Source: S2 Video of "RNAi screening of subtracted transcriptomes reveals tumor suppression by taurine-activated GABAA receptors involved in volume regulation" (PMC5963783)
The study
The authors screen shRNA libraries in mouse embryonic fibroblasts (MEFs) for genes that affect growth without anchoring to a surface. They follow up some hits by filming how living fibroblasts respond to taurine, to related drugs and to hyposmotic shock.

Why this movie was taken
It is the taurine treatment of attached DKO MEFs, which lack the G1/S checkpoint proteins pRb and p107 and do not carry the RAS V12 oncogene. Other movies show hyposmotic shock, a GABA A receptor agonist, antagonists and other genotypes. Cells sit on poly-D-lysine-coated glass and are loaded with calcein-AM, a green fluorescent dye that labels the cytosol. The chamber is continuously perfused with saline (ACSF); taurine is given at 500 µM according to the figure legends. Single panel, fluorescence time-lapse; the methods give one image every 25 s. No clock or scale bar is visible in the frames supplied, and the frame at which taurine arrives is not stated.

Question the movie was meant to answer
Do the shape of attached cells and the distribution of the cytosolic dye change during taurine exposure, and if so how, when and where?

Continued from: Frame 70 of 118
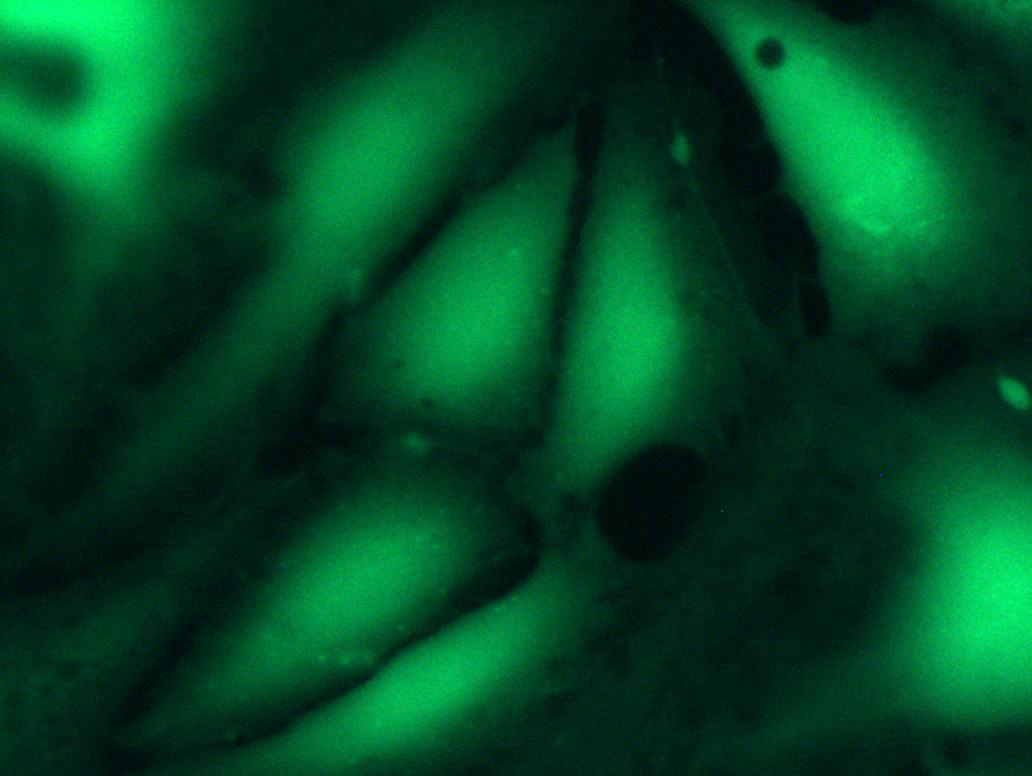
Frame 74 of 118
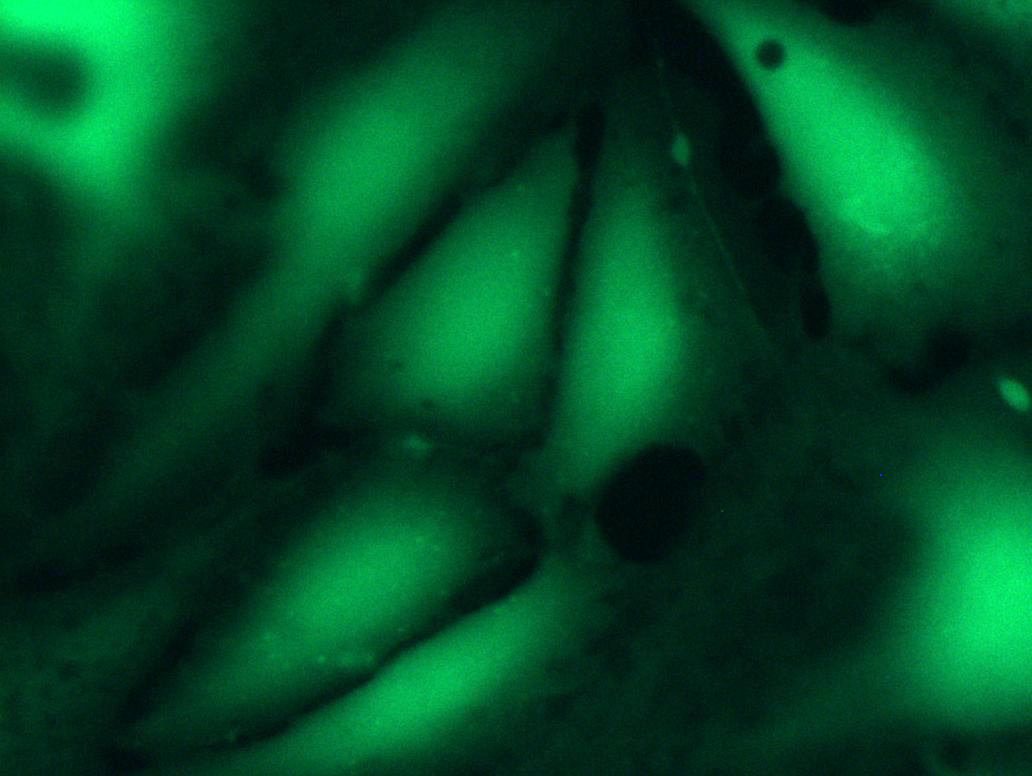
The fibroblasts do not visibly change shape, volume or dye distribution over these 100 seconds (4 intervals at 25 s). All bodies stay spread, the gaps between neighbours stay open, and calcein remains over the same thick centres without leaking or being diluted. At about 30 minutes, the cells either have not yet met taurine or are balancing any uptake or chloride flux well enough that little net water moves.

The fine structures show no directed activity. The streak in the gap between the two lower cells fades again without the facing margins moving, while the thread of the beaded process stands out more clearly. One small dye-free spot in the upper wedge-shaped cell blurs in place, and the puncta along the lower cell's edge hold their positions. Slight focus changes across structures at different heights probably explain this mix better than ruffling, a closing vacuole or vesicle traffic, though slow movement of a single compartment cannot be excluded.

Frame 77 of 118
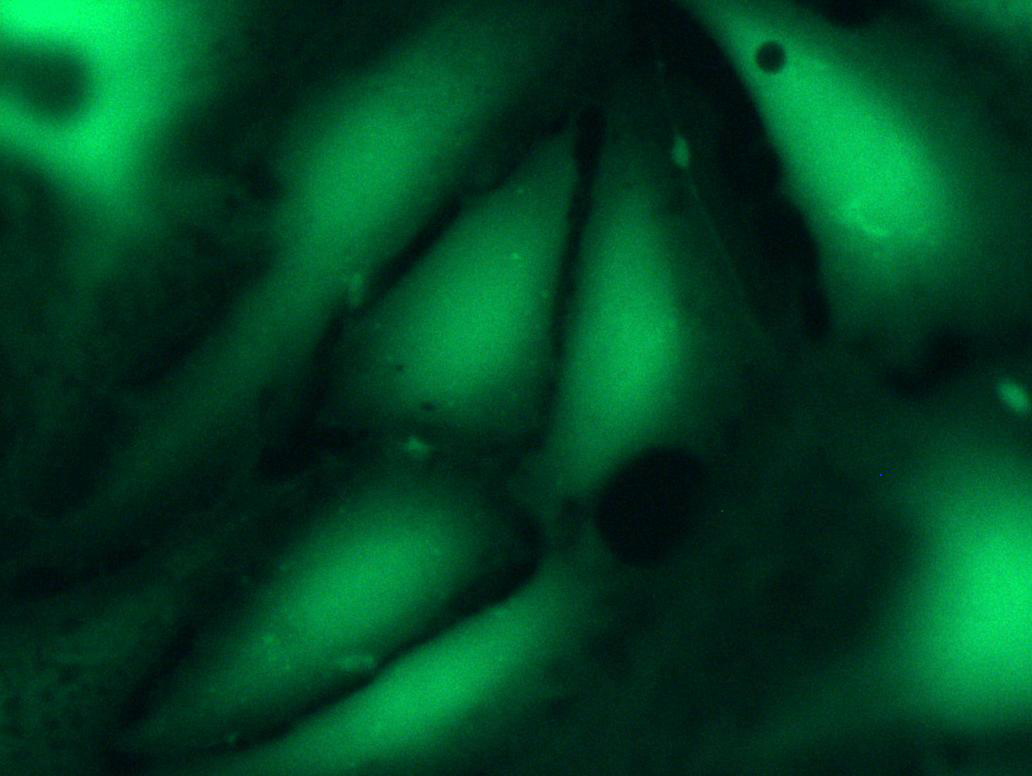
The fibroblasts do not visibly change shape or volume over these 75 seconds (3 intervals at 25 s). The bodies stay spread and the gaps between them stay open. In the large cell beyond the dark oval, calcein stays over the thick centre and the dim surrounding margin neither advances nor retreats. The bodies do dim together by roughly 5–7%, in two sudden steps separated by a flat pause. Refocusing, with brief extra bleaching, fits that pattern better than leakage, which should continue between the steps. At nearly 32 minutes, any taurine-driven osmolyte or chloride flux, if taurine is present, is still not moving enough water to overcome the cells' volume control, adhesion and cortical tension.

In the last 25 s, puncta and small dye-free spots sharpen together in both wedge-shaped cells, while the thread of the beaded process softens. Another focus shift onto existing vesicles and vacuoles or lipid droplets explains this better than simultaneous filling. The dye-free spot that blurred in my last note is distinct again in the same place, so it was probably out of focus, not closing.

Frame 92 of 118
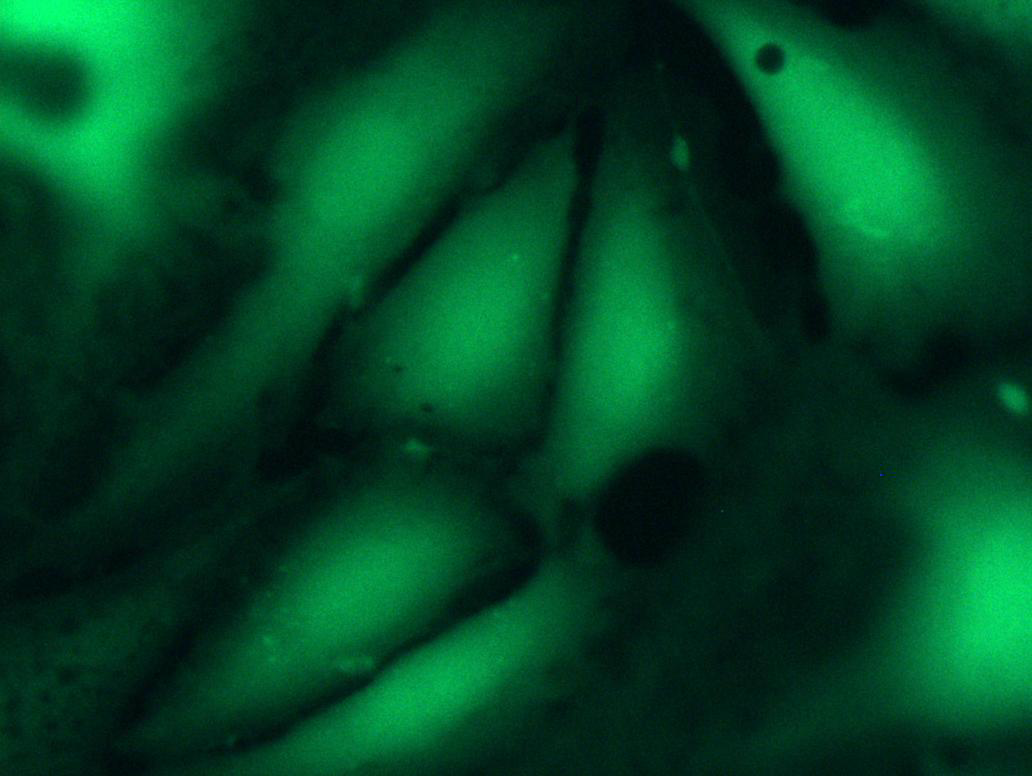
The fibroblasts stay attached and hold their dye over these six minutes (15 intervals at 25 s): their bodies lose only a few per cent of their calcein and keep their outlines. Thin margins do not darken. The sheet between the long spindle cell and its bright neighbour instead gains a little signal near the thick bodies, by up to about 8%, and is flat farther out. That argues against water loss or cytosol draining from the margins. Slight focus blur can spread light in the same way, so it does not establish swelling either.

One local change is more interesting. A short stretch of the spindle's flank, facing the upper wedge-shaped cell across the gap, brightens by about a fifth, while the other narrow gaps I compare it with change little. The spindle's margin may be bulging or ruffling slightly there, as it would if the cortex were weakening at that spot or more cytosol were pressing into a thin edge. Haze could contribute, and no rounded protrusion stands out, so about 38 minutes in I would call this a possible local change at one membrane site, not a response of the whole cell.

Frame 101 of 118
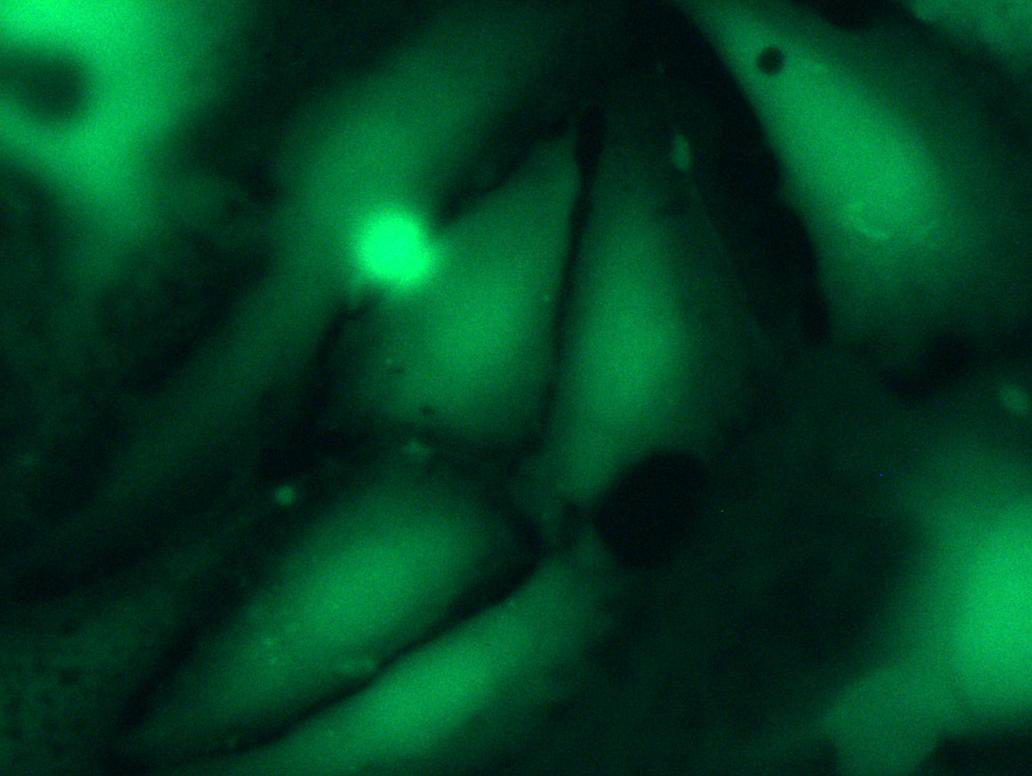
The fibroblasts have begun to bleb, the first clear shape change, about 40 minutes in. On the spindle's flank facing the upper wedge-shaped cell, at the stretch that had brightened, a tiny spot at frame 96 becomes a rounded bulge by frame 97. It enlarges fastest over the next 25 s, then keeps growing and brightening without retracting. At about the same time a second, dimmer bulge enters at the field edge below the bright cell beyond the dark oval. It rounds up, becomes lobed and spreads toward that cell, but its parent may lie outside the field. A small bright bead appears near the lower wedge at frame 100.

Calcein fills the bulges, so cytosol has flowed into them and their membrane still holds dye. The whole length of the spindle dims by about an eighth as its bulge fills while the upper wedge does not, which makes the spindle the probable parent. The large cell past the beaded process, the bright cell beyond the oval and the wedge-shaped cell beside the oval lose as much without a bleb I can see, so dye may also be starting to leave some cells. Probably the membrane detaches from weakened cortical actin and internal pressure inflates it. Taurine-linked ion and water entry could raise that pressure, but actomyosin contraction or injury could too.

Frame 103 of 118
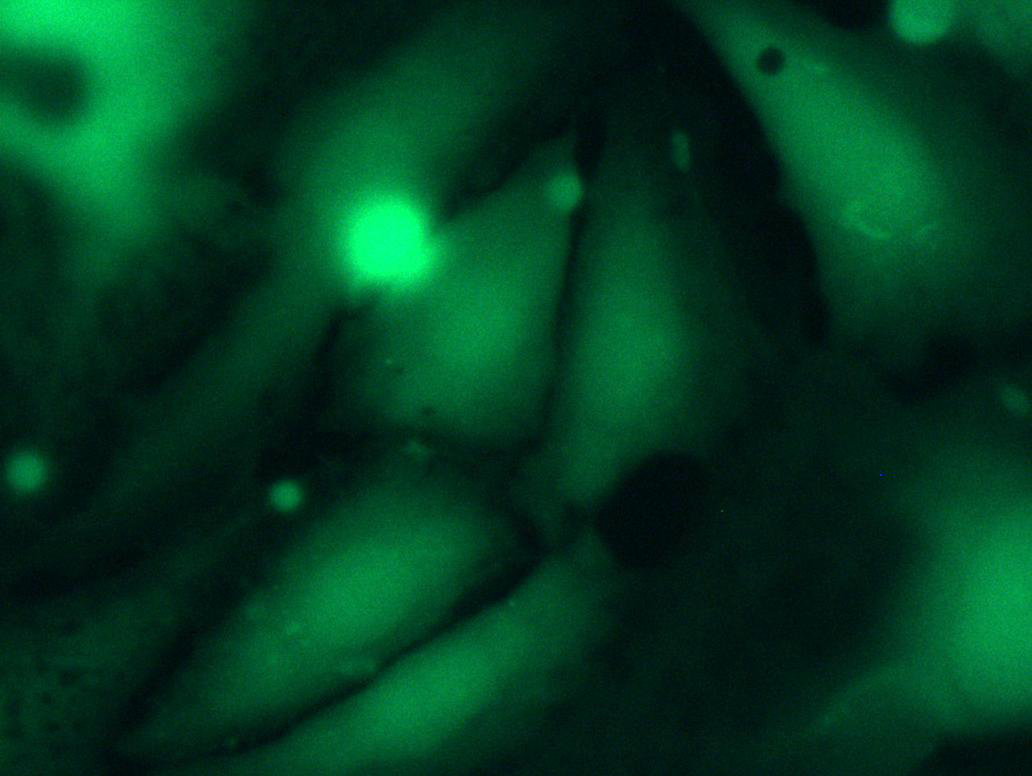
Blebbing is spreading from cell to cell, about 42 minutes in. Within 50 s, new calcein-filled spheres appear at the outer edge of the field beyond the spindle and beside the large cell past the beaded process, then at the tip of the upper wedge-shaped cell, rounded up within one 25 s interval. The bead near the lower wedge also enlarges, so it was probably a young bleb. Near-simultaneous onset in separate cells favours a shared trigger, perhaps osmotic or ionic stress from taurine, over one damaged cell, though phototoxicity would also be shared.

The first bleb keeps growing after more than two minutes. In other cells, ordinary blebs retract over 1–2 minutes as a contractile cortex rebuilds (PMC4632591); here that repair is probably failing or outpaced by pressure. The bodies keep their footprint but are now losing dye fast: several fall by about a sixth in these 50 s, including cells with no bleb in view, and signal summed over the whole field drops by nearly a tenth. Export into blebs would only move dye within the field, so some calcein is probably escaping the cells. Steady bleaching cannot explain a loss this abrupt. The lobed bulge at the field edge beyond the dark oval fades and loses its edge; flattening, dye loss or leaving focus could explain this.

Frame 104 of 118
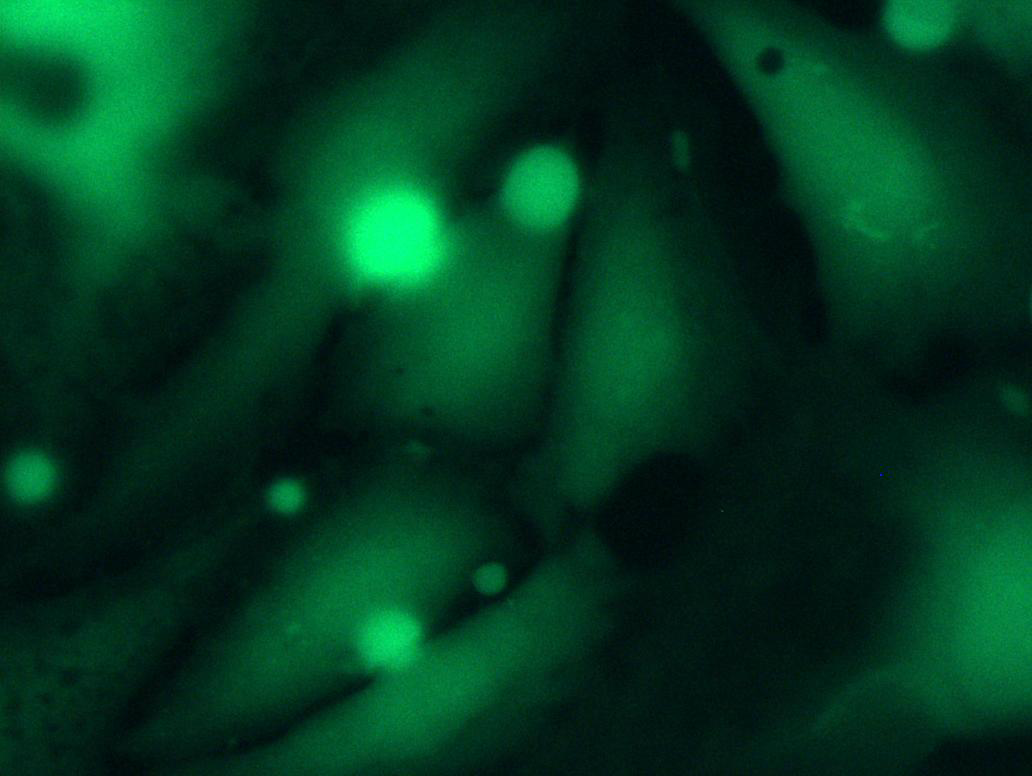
Blebbing accelerates within a single 25 s interval, about 43 minutes in, and now reaches the two lower cells. Two calcein-filled spheres, absent one frame earlier, appear along the gap between them. The larger overlaps both cells, so its parent is uncertain, though the lower wedge's body dims by about an eighth. The bleb at the upper wedge's tip slightly more than doubles in diameter, about a tenfold rise in volume if spherical, while that cell's body loses about a sixth of its signal and keeps its footprint.

Inflation this fast probably means cytosol is driven through a local breach between membrane and cortex, with membrane supplied by unfolding or by peeling further from actin. Export explains some of the dimming, but cells with no bleb in view fade by nearly a tenth in the same interval, so dye escape from the cells probably adds to it.

The other blebs also grow, each at its own pace: the one at the outer edge beyond the spindle roughly triples in volume, the bead beside the lower wedge gains about two thirds, and the first gains about two fifths. Each probably follows its own local pressure and membrane supply. None of these retracts, and their dye-filled, smooth outlines argue against their rupture so far.

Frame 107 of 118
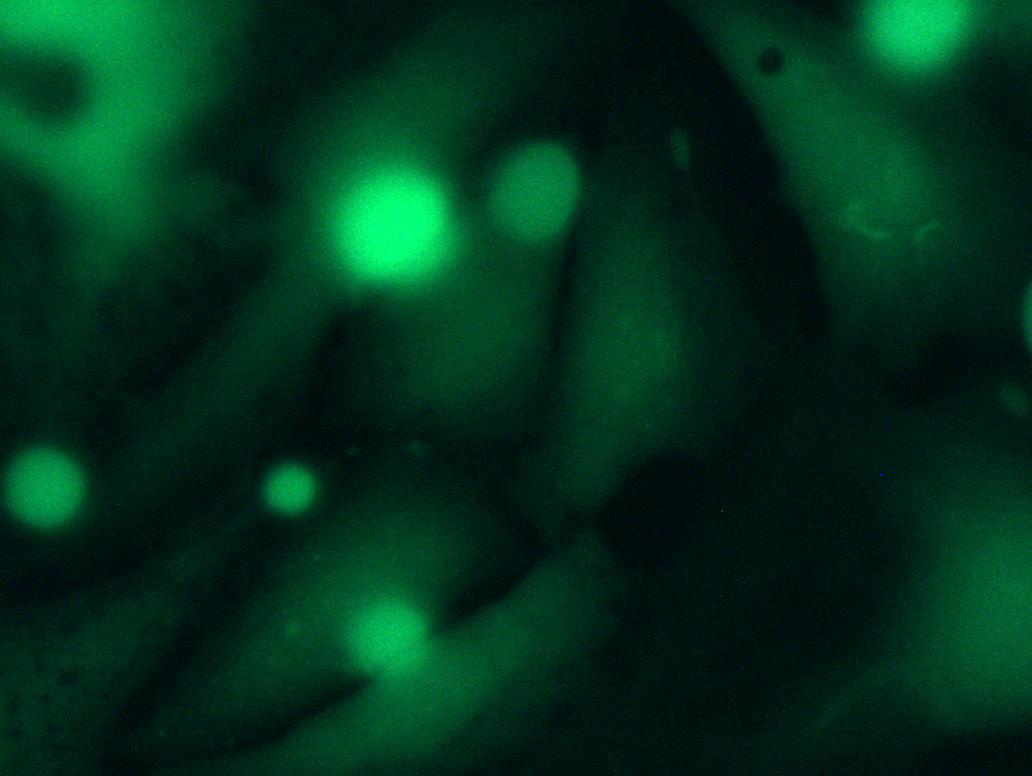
The blebs keep inflating as the cell bodies lose signal, about 44 minutes in. The young blebs at the outer edge beyond the spindle and beside the lower wedge grow steadily over these 75 s, roughly fourfold and threefold in volume if spherical. The bleb beside the large cell past the beaded process expands and brightens abruptly at frame 106, and a new one enters at that side's field edge.

The bleb at the upper wedge's tip enlarges slightly but loses about 30% of its brightness, as its parent body loses about a third. Its calcein is therefore falling faster than modest growth would dilute it, so dye is probably leaking through a failing membrane in this cell, with some dilution by incoming water. Other bodies fade by a quarter or more, including cells with no bleb in view, and the field as a whole loses about 15% of its signal. Loss from the cells, not only transfer into blebs, is the simplest reading. The bodies keep their footprint, so adhesion still holds.

The small sphere between the two lower cells shrinks, fades and is gone within 50 s. Cortical actin may have retracted it, but rupture, detachment into the perfusion or loss of focus would look similar. Bleb fates therefore differ locally.

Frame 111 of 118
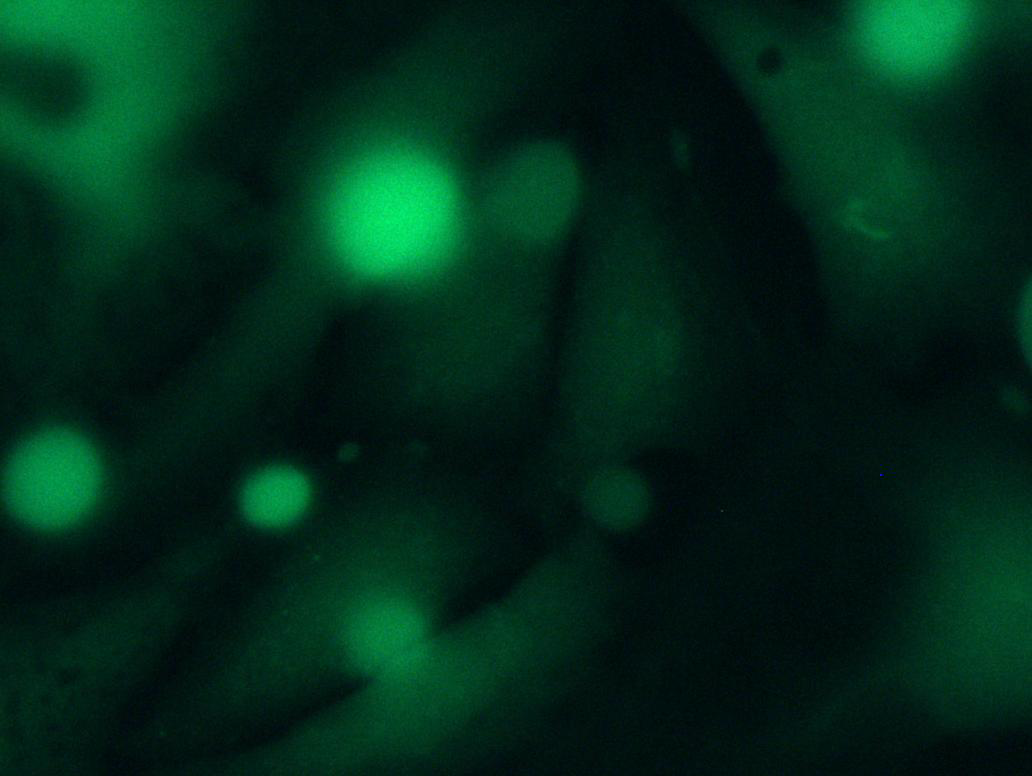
The blebs enter a phase where growth and dye loss go together, about 46 minutes in. Over these 100 s the bleb beyond the spindle roughly doubles in volume if spherical and the one beside the lower wedge grows about two and a half times, becoming oval, so local pressure still outpaces any cortical repair. The first bleb widens but dims, consistent with its calcein spreading through a larger volume.

The bleb at the upper wedge's tip loses more than a third of its signal without growing, so dilution cannot explain it; leakage through a failing membrane or dye return to the body fits better. Return alone is unlikely, because its parent fades as well. Most other bodies fade too while keeping their footprint, and the field loses about 5% of its signal every 25 s, far above the slow bleaching before blebbing began. Calcein is probably escaping from cells across the field.

A new, dim bleb appears at frame 110 where neighbouring cells meet the dark oval, and sharpens by 111. It probably inflated from already depleted cytosol, and its bulging over the oval favours a cell-free gap. A very small sphere in the gap between the upper and lower wedges, first visible at about frame 107, also grows steadily, probably another young bleb; the bright fleck next to it fades in place.

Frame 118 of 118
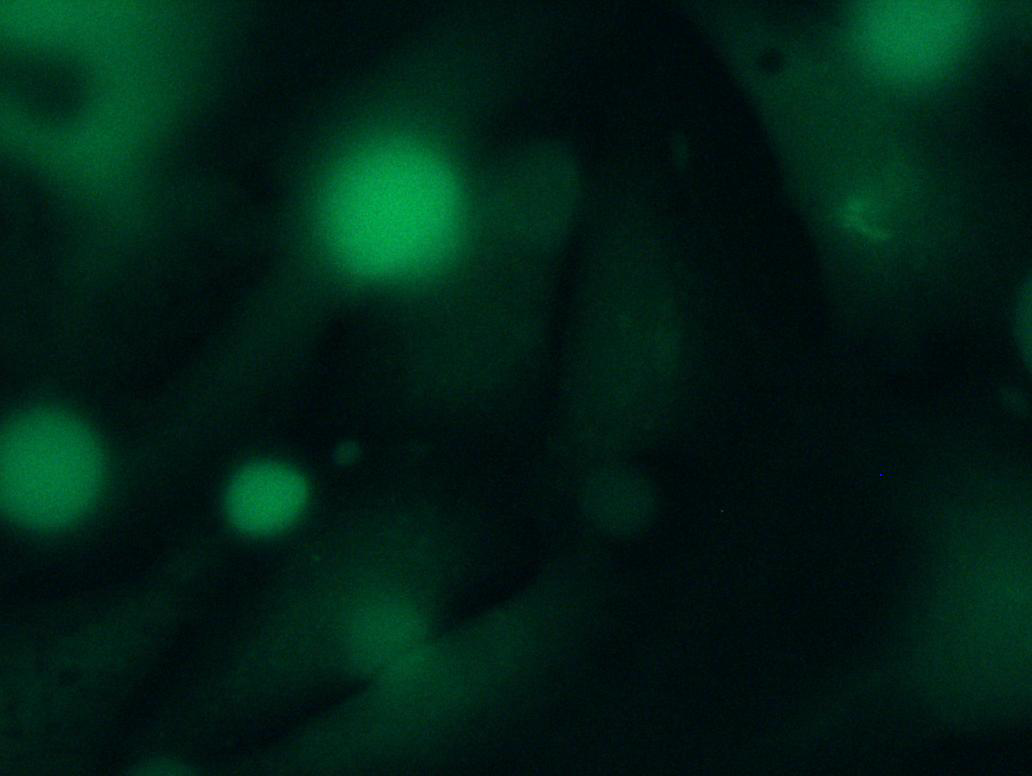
Bleb expansion is slowing and no large bleb retracts, so these fibroblasts end the movie, nearly 49 minutes in, with bulges they have not reabsorbed. The bleb beside the lower wedge gains perhaps half its volume if spherical, mostly early in these three minutes, then nearly plateaus; the one beyond the spindle grows modestly and the first barely widens. Driving pressure has probably fallen, or membrane supply or a rebuilding cortex now limits growth. One more dim bulge appears at the field edge below the lower cells, so initiation has not entirely stopped.

The bodies lose roughly another quarter or more of their calcein, and the field as a whole keeps fading by 4–5% every 25 s, so export from body to bleb cannot explain it. Bleaching was far slower before the blebs appeared, so leakage or efflux out of the cells probably dominates. The two growing blebs dim no more than their enlargement would dilute them, which suggests that they keep their dye, whereas the upper wedge's tip bleb fades without growing. Smooth outlines argue against outright rupture.

Overall, attached cells keep their footprint but, after about 39 quiet minutes, push cytosol into large, lasting blebs and lose most of their dye. This movie alone, without taurine's arrival time, leaves a link to taurine plausible, not proven.

